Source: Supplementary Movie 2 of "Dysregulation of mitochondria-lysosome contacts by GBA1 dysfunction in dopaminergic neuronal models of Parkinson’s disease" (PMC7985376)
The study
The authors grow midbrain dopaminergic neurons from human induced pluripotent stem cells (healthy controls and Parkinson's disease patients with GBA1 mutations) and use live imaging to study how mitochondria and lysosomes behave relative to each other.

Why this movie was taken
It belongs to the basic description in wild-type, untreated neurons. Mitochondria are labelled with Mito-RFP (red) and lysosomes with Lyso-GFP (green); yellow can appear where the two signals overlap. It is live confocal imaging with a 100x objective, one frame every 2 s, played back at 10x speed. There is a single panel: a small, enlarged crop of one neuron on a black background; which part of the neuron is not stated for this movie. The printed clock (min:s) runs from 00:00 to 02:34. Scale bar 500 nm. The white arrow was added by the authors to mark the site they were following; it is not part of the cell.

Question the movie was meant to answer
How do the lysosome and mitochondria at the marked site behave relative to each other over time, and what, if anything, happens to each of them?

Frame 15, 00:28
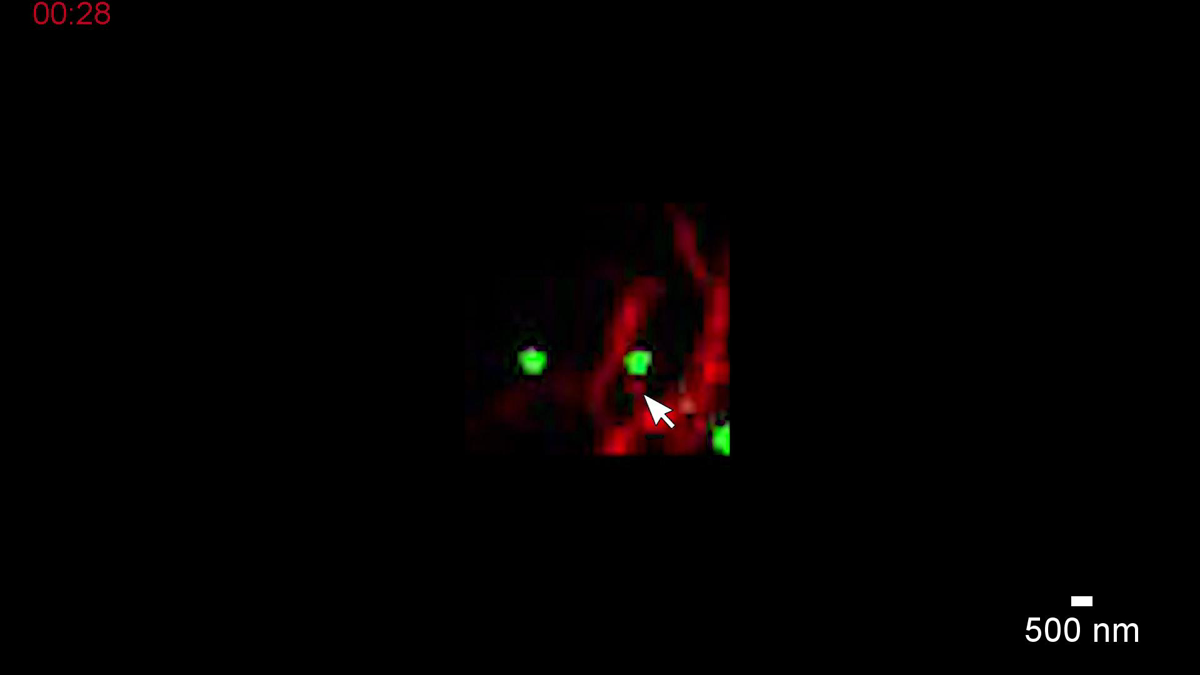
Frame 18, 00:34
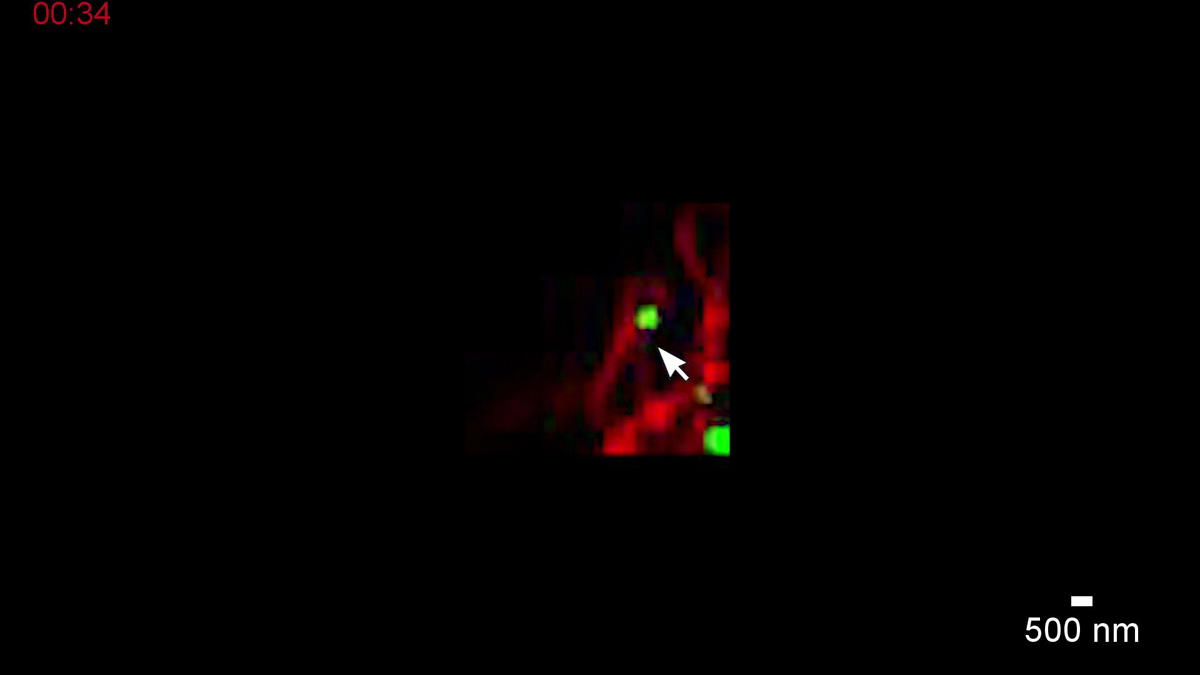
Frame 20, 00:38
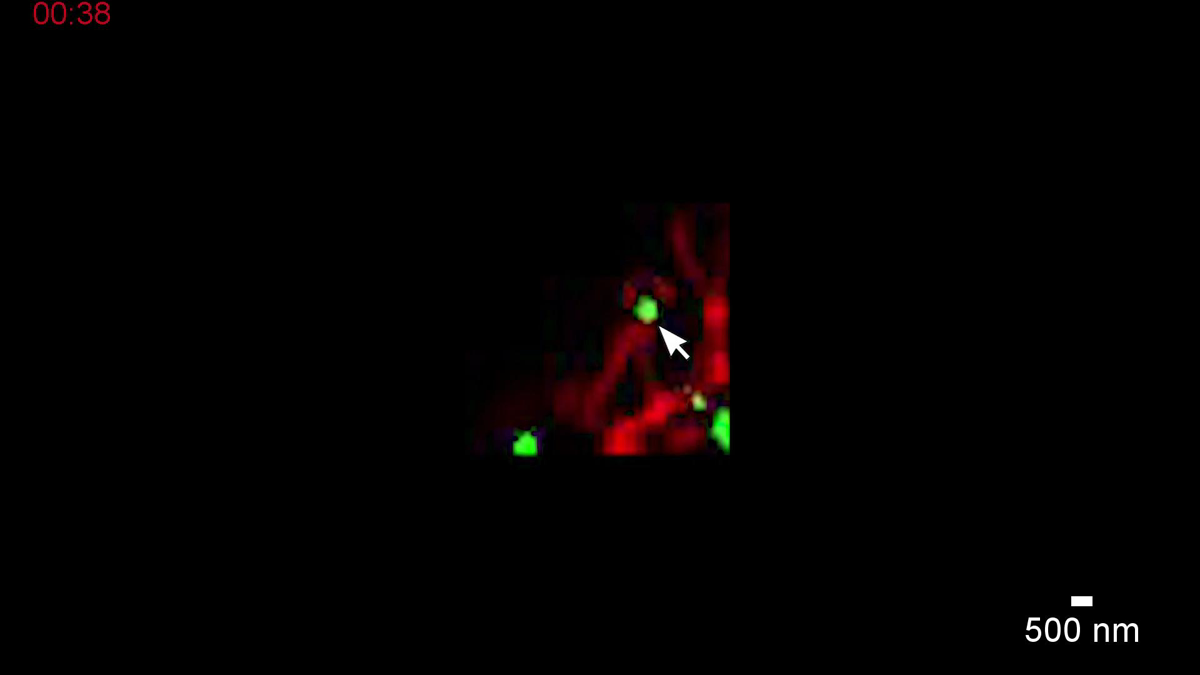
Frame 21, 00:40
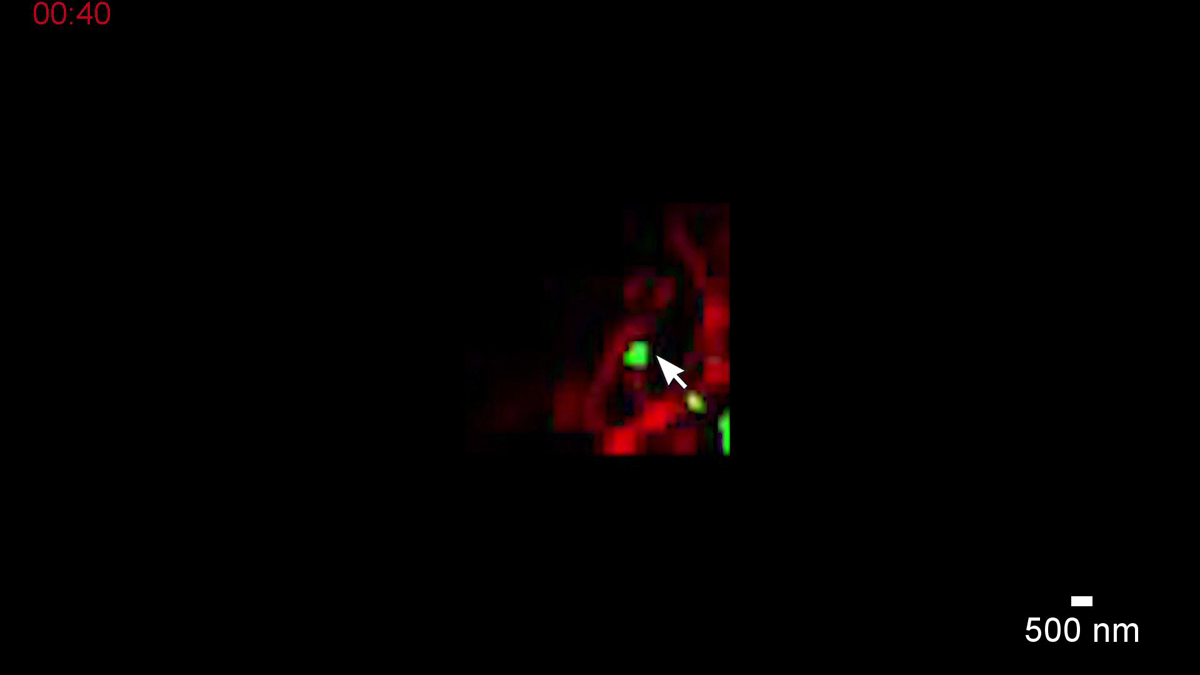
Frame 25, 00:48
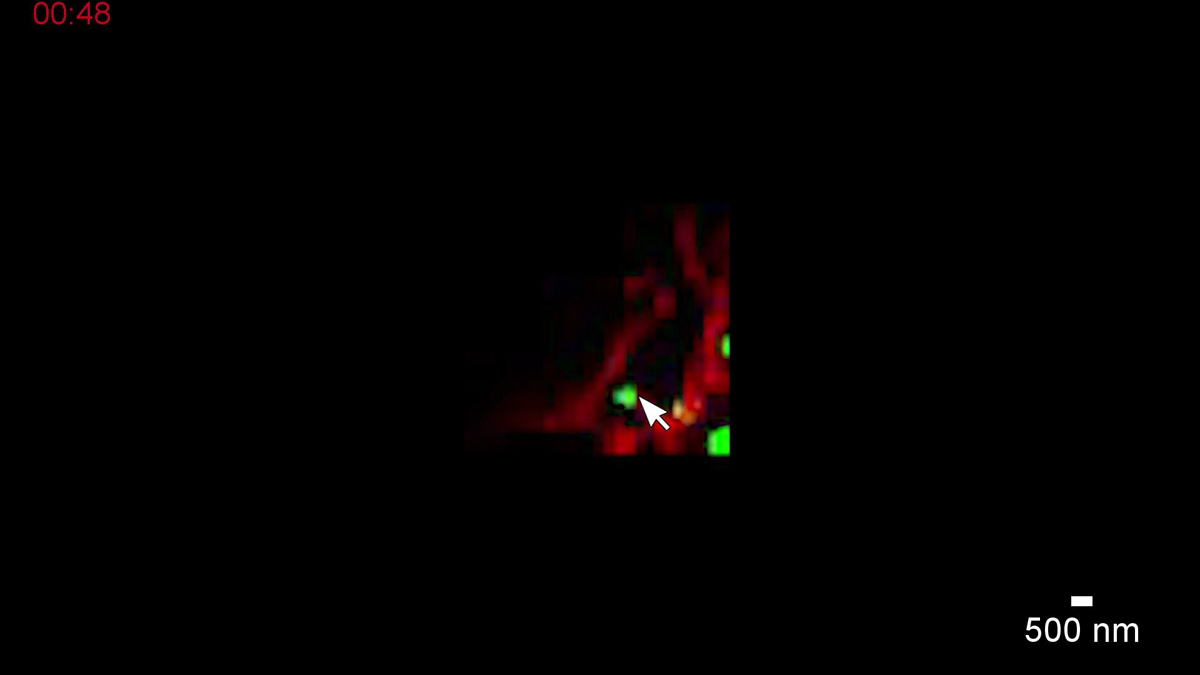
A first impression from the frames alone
A thin mitochondrial thread appears on both outward runs of the same lysosome. Seen: a faint Mito-RFP thread trails back to the original tubule at 00:28–00:30 and again at 00:36–00:38. A clearer strand appears along a similar path at 00:52–00:56. Inference: repetition in one movie makes chance less likely and suggests the lysosome draws out a thin mitochondrial tubule, so lysosome motors would indirectly shape the mitochondrion. Known: tubules pulled out by motors have been described for mitochondria in other cells. The alternative is one pre-existing thin tubule moving in and out of focus along the same microtubule as the lysosome.

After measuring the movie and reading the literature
Mitochondrial thread seen on one lysosome's two runs
In one human neuron, one lysosome made two trips 2.5-3 micrometres away from a mitochondrion, and on both a thin mitochondrial thread appeared behind it and was lost around its return; whether the lysosome pulls the thread is untested.

What pulls the thread is untested: the movie has one optical plane, 2-s frames and no perturbation of motors or tethers. What is seen is a coincidence, in 2 of 2 runs of one lysosome in one neuron.

A lysosome that had sat on the end of a mitochondrial tubule leaves twice, for trips of about 2.5 and 3 um. On each, a thin strand of mitochondrial label appears in the space below it, in the same frame, and is lost around its return. Contrast is above 30 in 13 of 13 away frames and in 0 of 60 home frames, with a threshold chosen afterwards. A second measure agrees over most of the first 45 frames, with some overlap at f15, f33 and f35. Fig. 1c, of better quality and without an arrow over the strand, shows it too, so it is not compression.

Two corrections: the first run has one continuous thread rather than two, and the second lasts beyond frame 29.

The pulling interpretation is only partly supported. For it: absence before, presence twice, loss on return, and a neighbouring tubule that shifts about 0.5 um during run 2. Against it: only 27 of 40 measurements between lysosome and base show the separate line, the top band never does clearly, and in run 2 the strand joins the neighbouring tubule below the lysosome. A free tip held by the lysosome is therefore not shown. The neighbour recoils at one height and not another. In Movie 4 a mitochondrial tip grows towards a nearly stationary lysosome, so tips can move on their own in these cells. I put towing at about 42%, mitochondrion-driven extension at 33% and a tubule shifting in or out of focus at 17%.

Time labels in the figures and movie clocks disagree (Fig. 1c by visual match; Movie 4 against Fig. 2a), so speeds should not be trusted. None of five other movies contains a comparable run, so repetition is untested.

The source paper shows the strand without mentioning it in the passages read; it presents stable contact and division. Thin tubules drawn out by motors are established, and the nearest paper opened states that hitchhiked organelles can also draw them out. What is left is one neuronal case of a known kind. Faster volumetric imaging of thread tip and lysosome, and motor recruitment to lysosomes only, would decide.

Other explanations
1. The mitochondrion extends the tubule with its own motors, and the lysosome is tethered to it or shares the track. About 33%. For: KIF5B-driven tubulation is known; Movie 4 shows a tip moving without the lysosome; the thread joins a neighbouring tubule. Against: twice out and twice back with the same lysosome, though a passenger would show that too.
2. A pre-existing thin tubule or branch coming into focus or swinging. About 17%. For: one plane; whole-field red rises slightly in f15-17 and f27-30, partly from the thread itself; the right tubule brightens in f29 (213 against 163-180 in f27-28). Against: the left tubule does not brighten (119 in f14, 107-124 in f15-17; 99 in f26, 97-107 in f27-30), and focus would have to match the lysosome twice. The focus-sharpness measure was too noisy to decide.
3. Codec residue, bleed-through or arrow. About 4%. Against: several frames long, clear of the lysosome, no red trail behind the moving lysosome at x about 533, and independently visible in Fig. 1c.
4. Division or fusion at the lysosome alone, as the authors label the movie. About 4%. It fits the gap near the lysosome at f20-21 and the junction in run 2, but not a line that comes and goes twice.

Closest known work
Nearest opened: PMC10998583. Force on mitochondria draws out thin tubules that retract or divide, and it states that pulling by motors or 'hitchhiked organelles' elicits mitochondrial tubulation, citing Wang 2015 and Guo 2018 (Cell). Same: thin tubules that extend and retract. Different: non-neuronal cell lines, kinesin recruited to mitochondria. Left as new: the coincidence with one lysosome at a contact in a human dopaminergic neuron.
PMC7478960 (opened): KIF5B-driven tubulation at ER contacts, Cos-7; the mitochondrion's own motor.
Wang 2015, PMC4650629: tried, not in the open collection.
Guo 2018: not found by search, known only through the citation; whether its organelle is a lysosome was not verified.
PMC7985376: source (opened).
PMC9437119 and PMC11318672: abstracts only.

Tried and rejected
Ridge threshold of 10 gave 27% positives with no thread expected, so 30 was used, chosen afterwards. Gap intensity fails late, as the left tubule drifts into the window (home maximum 65, around frames 73-76). Edge-sharpness focus proxy too noisy. The tracker merged two lysosomes at f30; a check's value was used. Thread-first or lysosome-first order could not be resolved. Red beyond the lysosome was hardly testable while it was away: 'beyond' values within f15-34 are 19 or less, but nearly all come from return or home frames. Searches found no direct report of lysosomes pulling mitochondrial tubules in neurons.

